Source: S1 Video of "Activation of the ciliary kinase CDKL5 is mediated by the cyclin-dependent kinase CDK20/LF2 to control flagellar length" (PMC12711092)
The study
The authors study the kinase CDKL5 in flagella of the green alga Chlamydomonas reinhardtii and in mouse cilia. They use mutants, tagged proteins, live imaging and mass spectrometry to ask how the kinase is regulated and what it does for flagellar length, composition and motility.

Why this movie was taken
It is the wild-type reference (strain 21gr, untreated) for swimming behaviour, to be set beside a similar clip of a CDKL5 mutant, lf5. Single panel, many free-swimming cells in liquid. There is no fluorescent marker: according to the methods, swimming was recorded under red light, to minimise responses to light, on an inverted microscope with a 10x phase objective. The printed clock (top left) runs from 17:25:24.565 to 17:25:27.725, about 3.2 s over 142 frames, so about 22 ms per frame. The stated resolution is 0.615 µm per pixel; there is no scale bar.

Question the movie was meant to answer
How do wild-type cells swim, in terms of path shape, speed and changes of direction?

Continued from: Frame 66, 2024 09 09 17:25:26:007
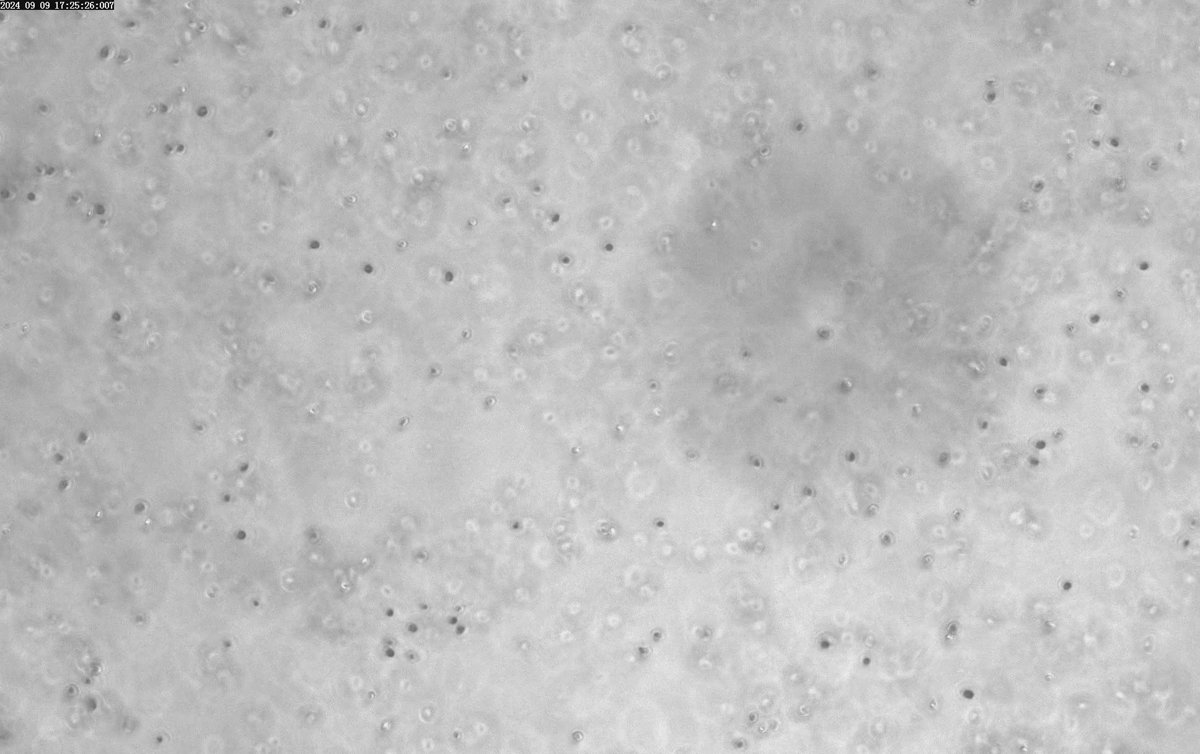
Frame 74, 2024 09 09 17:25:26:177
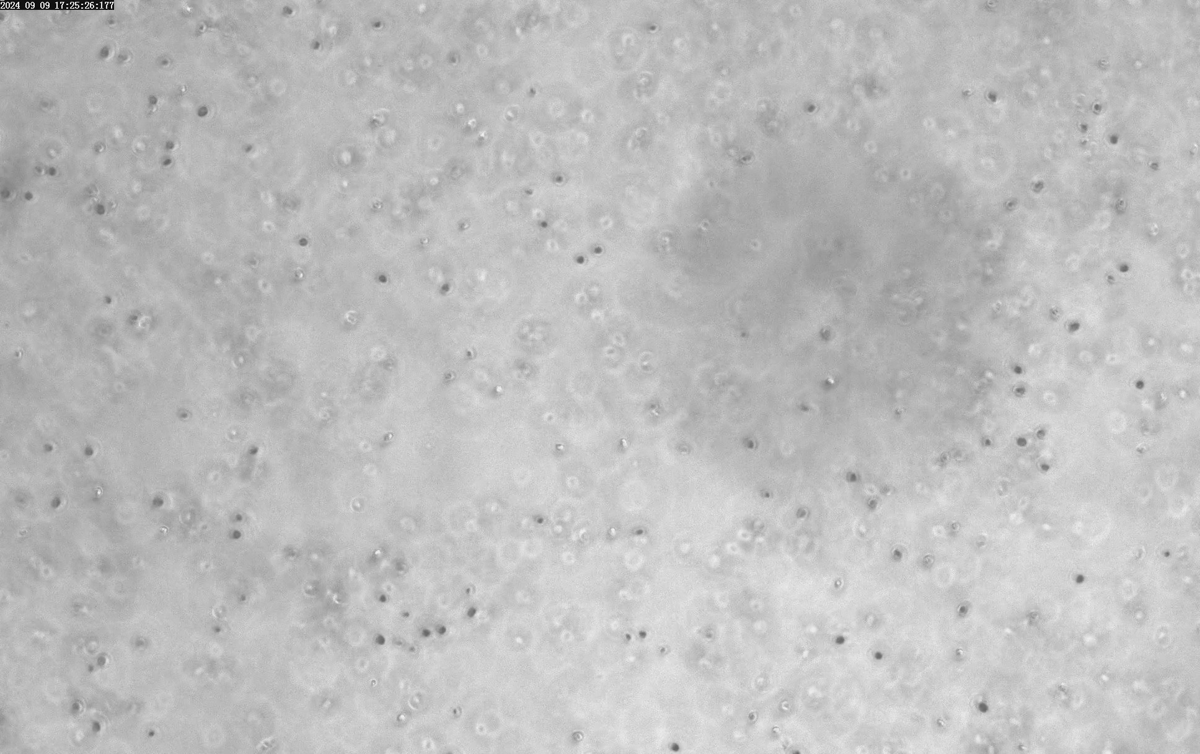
The cells at the lower-right edge of the shaded patch pass each other without stopping. They slide by on opposite headings and end about three body lengths apart. One covers roughly 18 µm in 0.17 s (about 105 µm/s) on a nearly straight path; the other drops from about 110 to 65-70 µm/s as it passes. At closest approach they were within combined flagellar reach if they lay at the same depth, so its slowing could reflect light contact, or a phase of its helix that points partly in depth. No full stop or reversal follows.

Just above, another oppositely directed pair has closed to about two body lengths, as have two cells left of the patch; their outcomes are still open.

The left-central pair is now more than seven body lengths apart, still on the same headings 0.5 s after overlapping, which leaves no room for a backward episode.

The dark lower-right cell holds about 120 µm/s. The cell that came into focus near the right edge now makes only about 35 µm/s in projection while staying sharp.

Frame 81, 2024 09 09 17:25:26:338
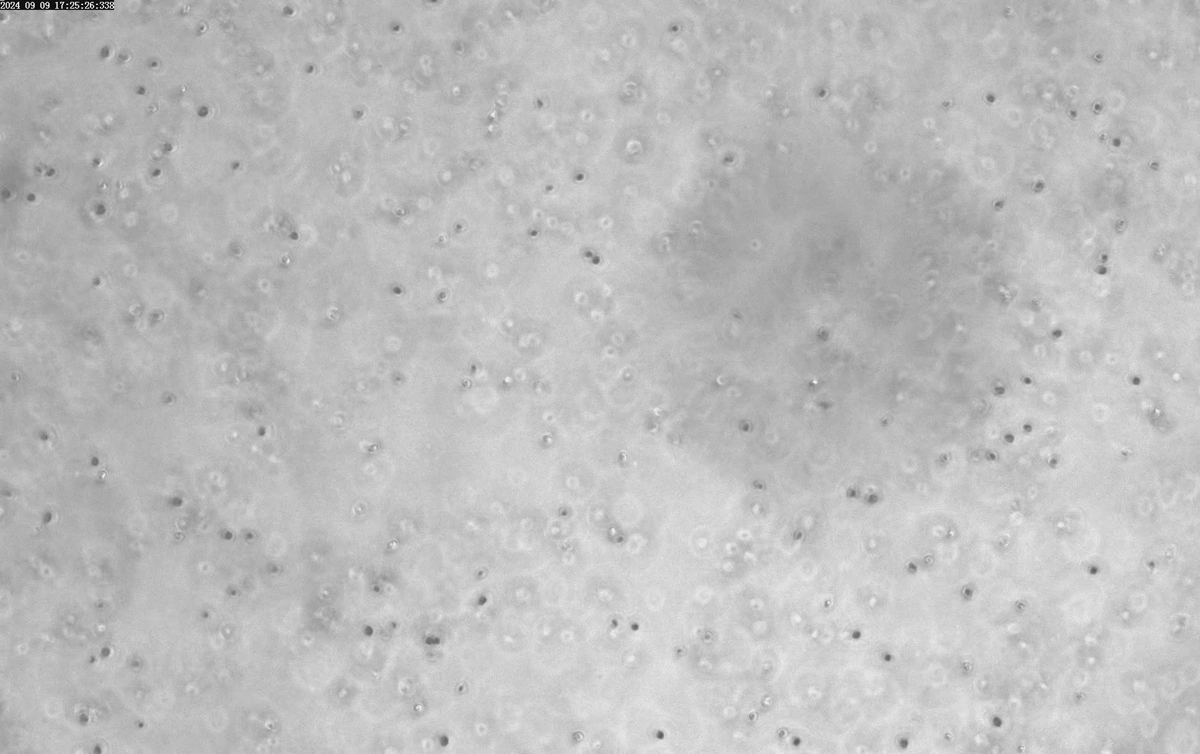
The wild-type cells keep swimming through repeated close encounters, but one pair at lower left-centre does not simply pass. The two approach at about 85-95 µm/s each, and once their bodies are within one body length they stop closing and move off sideways together. Two separate bodies stay visible throughout, so one is not crossing over the other as the left-central pair did; contact between flagella or bodies is the likely cause, and the outcome is open.

The left-central pair is now about eleven body lengths apart on the same headings, confirming its crossing. Near the patch edge, the cell that slowed while passing a neighbour now bends by about 60°, still advancing at roughly 70 µm/s. It made the same swing about 0.8 s ago, so its helix is the likeliest cause.

The oppositely directed pair at the patch edge passes at about two body lengths without a halt, and in the upper right two cells overlap in projection and emerge still moving. The pair left of the patch nearly touches; its outcome is open. The dark lower-right cell holds about 125 µm/s, while the sharp cell near the right edge makes 30-35.

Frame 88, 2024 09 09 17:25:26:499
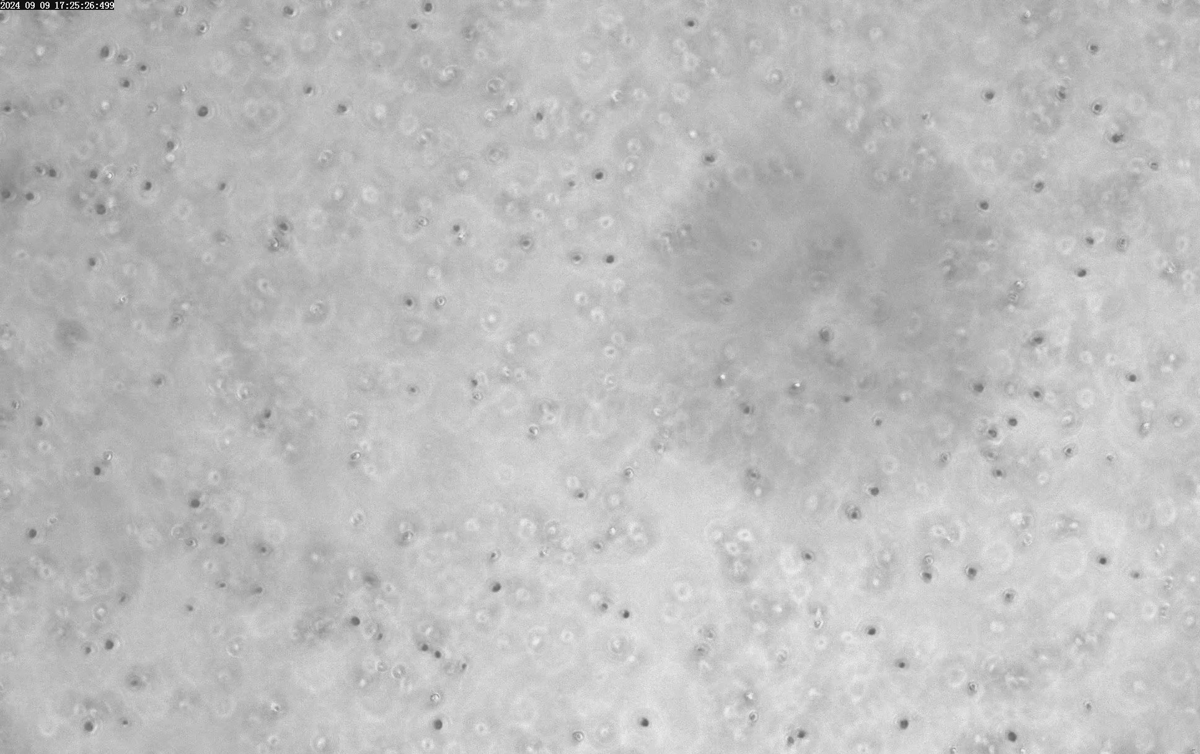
The pair at lower left-centre has deflected each other, the first encounter here that clearly changes a course. They travel side by side at about 60 µm/s, nearly touching, until about 26.43 s and then part. One swims off at about 95 µm/s on a heading turned by roughly 55°; the other, turned by about 100°, slows to about 25 µm/s. Neither stops completely or runs backward, so this looks like mechanical steering by touching flagella or their flow rather than a calcium-triggered shock, although the flagella are unseen.

The pair left of the patch opens to about 3.5 body lengths. Each continues its straight line through the meeting, so they crossed, probably at slightly different depths. The opposed pair at the patch edge widens to about six body lengths at roughly 110-135 µm/s, with no delayed stop.

Just below that pair, two cells run parallel at about 100-115 µm/s, keeping a spacing near two body lengths, while a third swims another way and the patch-centre cell barely moves. Flow is therefore not carrying them, and the shared heading could be chance. The sharp cell near the right edge continues at about 30 µm/s.

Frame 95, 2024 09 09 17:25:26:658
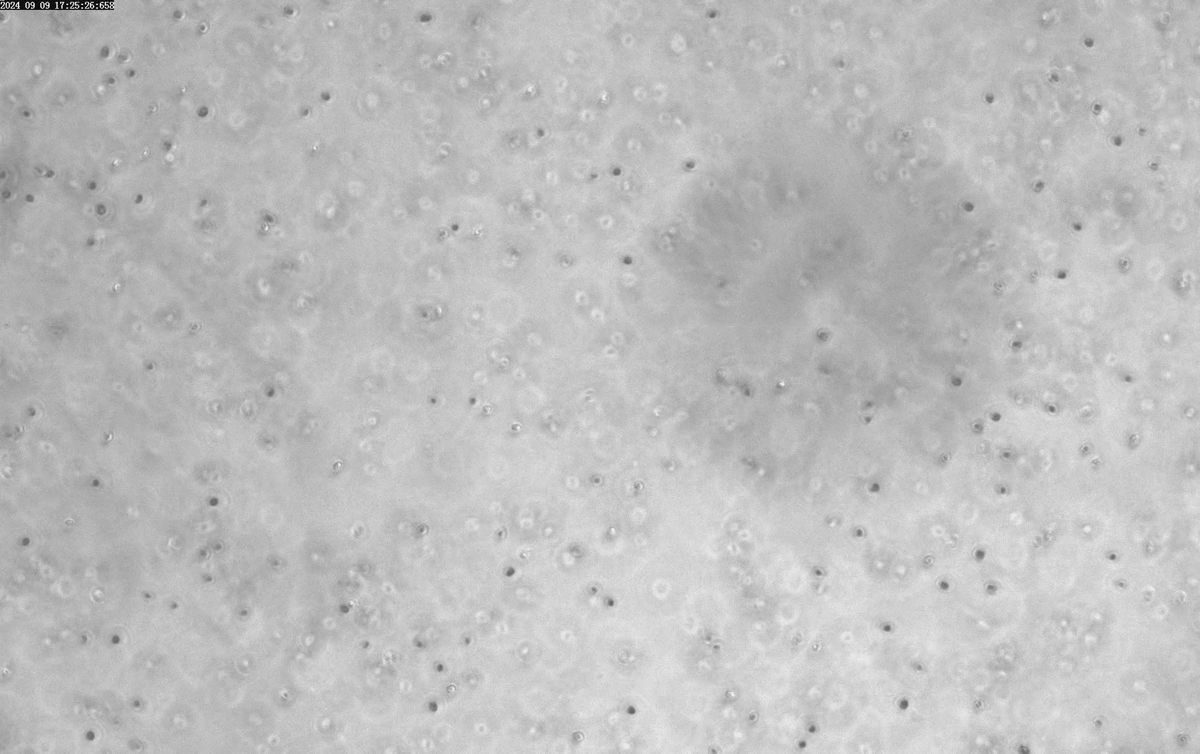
The wild-type cells still beat without a visible break, and speed and heading come apart clearly. To the lower right of the shaded patch, three neighbours advance at about 85-115 µm/s on three different headings. Their flagella probably deliver similar drive while each cell keeps its own direction, as expected with little phototactic steering. Two of the three close from about eight to under five body lengths; that encounter is still open.

Of the lower left-centre pair, one cell swims on at about 85 µm/s, while the other creeps for part of the interval and then heads back the way it came, now more than three body lengths from its partner. Its propulsion is recovering after the contact. The opposed pair at the patch edge opens to nearly ten body lengths, and the pair left of the patch to about six, with no stop or sharp turn.

Below the patch, one cell swims away at about 115 µm/s while its neighbour stays put, again excluding flow. The slow right-edge cell moves less than half a body length and softens, having sharpened earlier. It is crossing the focal plane, so motion in depth explains at least part of its low speed.

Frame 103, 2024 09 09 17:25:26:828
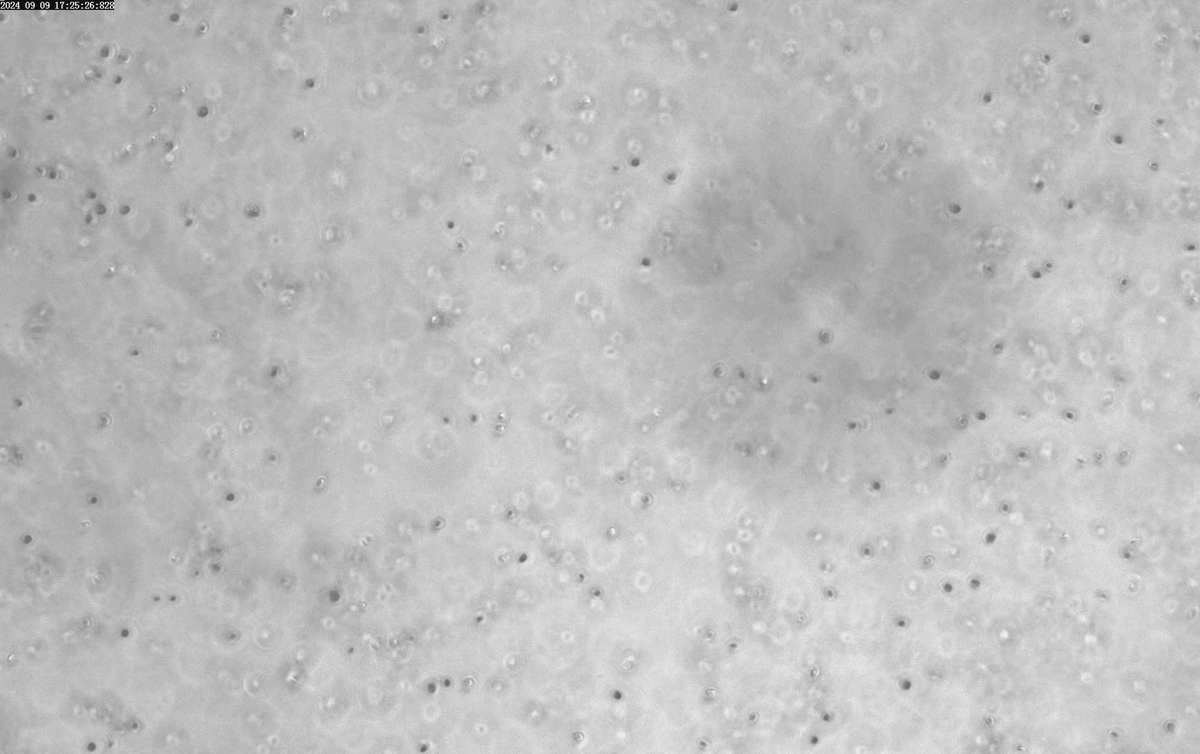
Most wild-type cells keep swimming, but one near the lower right of the shaded patch has stopped making headway. It belongs to the pair that was closing before and swam at about 100 µm/s until roughly 26.72 s; it then halts within two or three frames. Its neighbour closes from about 4.5 to 2.5 body lengths at roughly 90 µm/s. Their spacing at the halt, about 3.5 body lengths, slightly exceeds combined flagellar reach, so contact is an unlikely trigger. Its flagella may have paused spontaneously, or it may be turning along the viewing axis, though it stays sharp. I see no fast backward run.

At the patch's lower edge, two cells lying about a body length apart separate on nearly opposite headings to about four, at roughly 90 and 125 µm/s. Nearby, two others run almost parallel at 80-90 µm/s while a third heads the opposite way, consistent with independent propulsion.

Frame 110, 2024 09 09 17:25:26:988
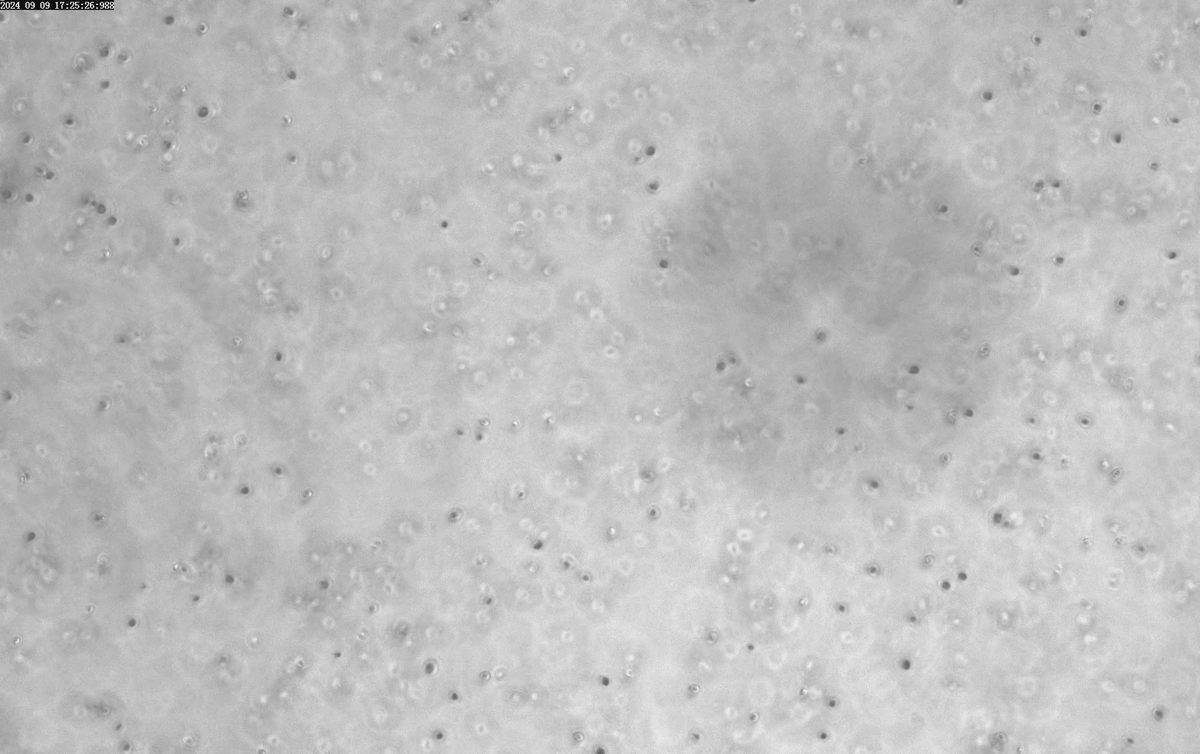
The stop now looks more convincing: the cell near the lower right of the shaded patch makes no forward progress for another 0.16 s and remains sharp, which argues against swimming or turning in depth. It edges backward at only about 15-20 µm/s, far slower than the calcium-dependent shock response. Its flagella are probably quiescent or beating without net thrust. Adhesion to the glass is possible but less favoured, because red light strongly weakens flagellar adhesion in this species (PMC7759384) and a tethered cell should not drift. Its neighbour keeps swimming at about 80 µm/s and bends gently, closing to just under two body lengths, so only one of the pair has lost propulsion.

Just above them, two cells meet almost head-on. One advances about two body lengths (roughly 125 µm/s) and the other over one and a half (about 105 µm/s), until they lie side by side, nearly touching in projection. Neither slows beforehand, and the outcome is open. A dark cell at lower right, not the one followed earlier, swims at about 125 µm/s, so the pause is an individual event.

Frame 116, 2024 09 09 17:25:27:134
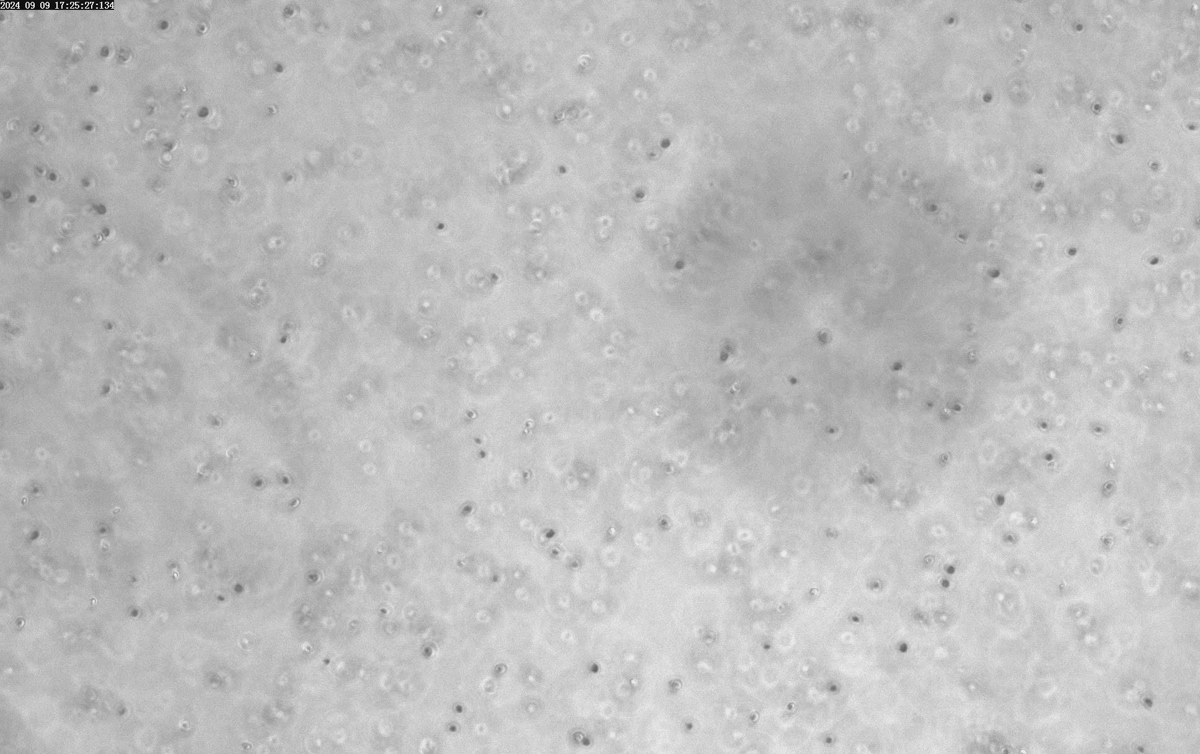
One wild-type cell near the lower right of the shaded patch still makes no headway, now for roughly 0.4 s, while its neighbour swims past at about 80-90 µm/s. Their centres come within about 1.5 body lengths, inside flagellar reach, and both look sharp, so they probably lie at similar depths. Even so, the mover does not halt and the stalled cell is not visibly pushed. The stalled cell keeps edging backward at no more than about 15 µm/s, as it did before its neighbour arrived, so a fast backward shock response is unlikely and a firm hold on the glass is hard to reconcile with the drift. Resting or ineffective flagella in free liquid fit better.

Just above, the head-on pair parts. The darker cell continues at about 120 µm/s and its partner at roughly 90 µm/s in the opposite direction, opening to nearly four body lengths. Because they differ in appearance they can be followed apart, and neither pauses, so this looks like a pass rather than a contact-triggered stop. The second dark cell at lower right swims at about 115 µm/s.

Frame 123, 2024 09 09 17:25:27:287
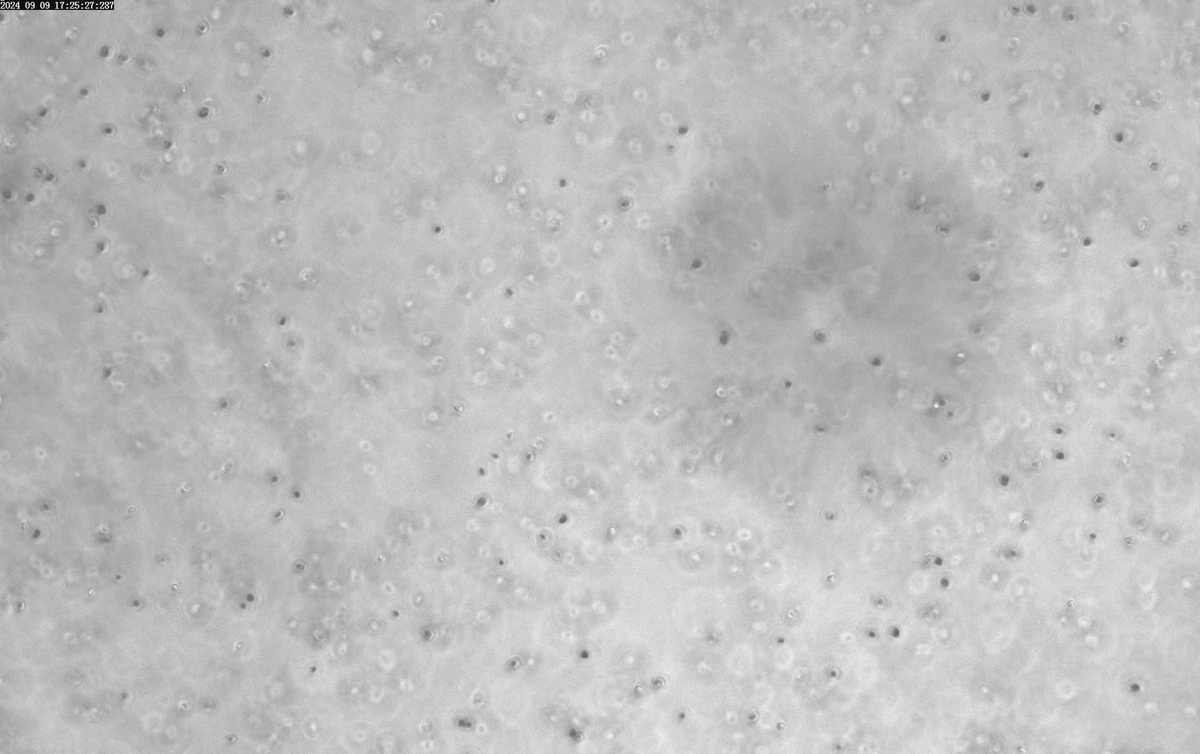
One wild-type cell near the lower right of the shaded patch still produces no forward travel, now for about 0.55 s, and it stays sharp. It has slipped back less than a body length in all. Its neighbour swims away at roughly 90-100 µm/s, widening their spacing from about 1.5 to just over two body lengths, so the close pass neither stopped the mover nor restarted the stalled cell. A nearby cell that has been fixed throughout is ringed, so the sharp stalled cell does not rest at the same depth. A resting or ineffective beat in the liquid is therefore the likelier cause; Chlamydomonas does show such quiescent stops under red light (PMC9683786). Adhesion to the other glass face is not excluded.

Just above, the head-on pair opens from about four to seven body lengths. The darker cell makes about 125 µm/s and its partner about 80 µm/s, each nearly straight, and neither shows a delayed stop, which supports an undisturbed pass.

Right of the patch, two cells approach from opposite sides at about 115-130 µm/s, closing from eight to five body lengths without slowing. The stall therefore still looks like an exception to steady forward propulsion.

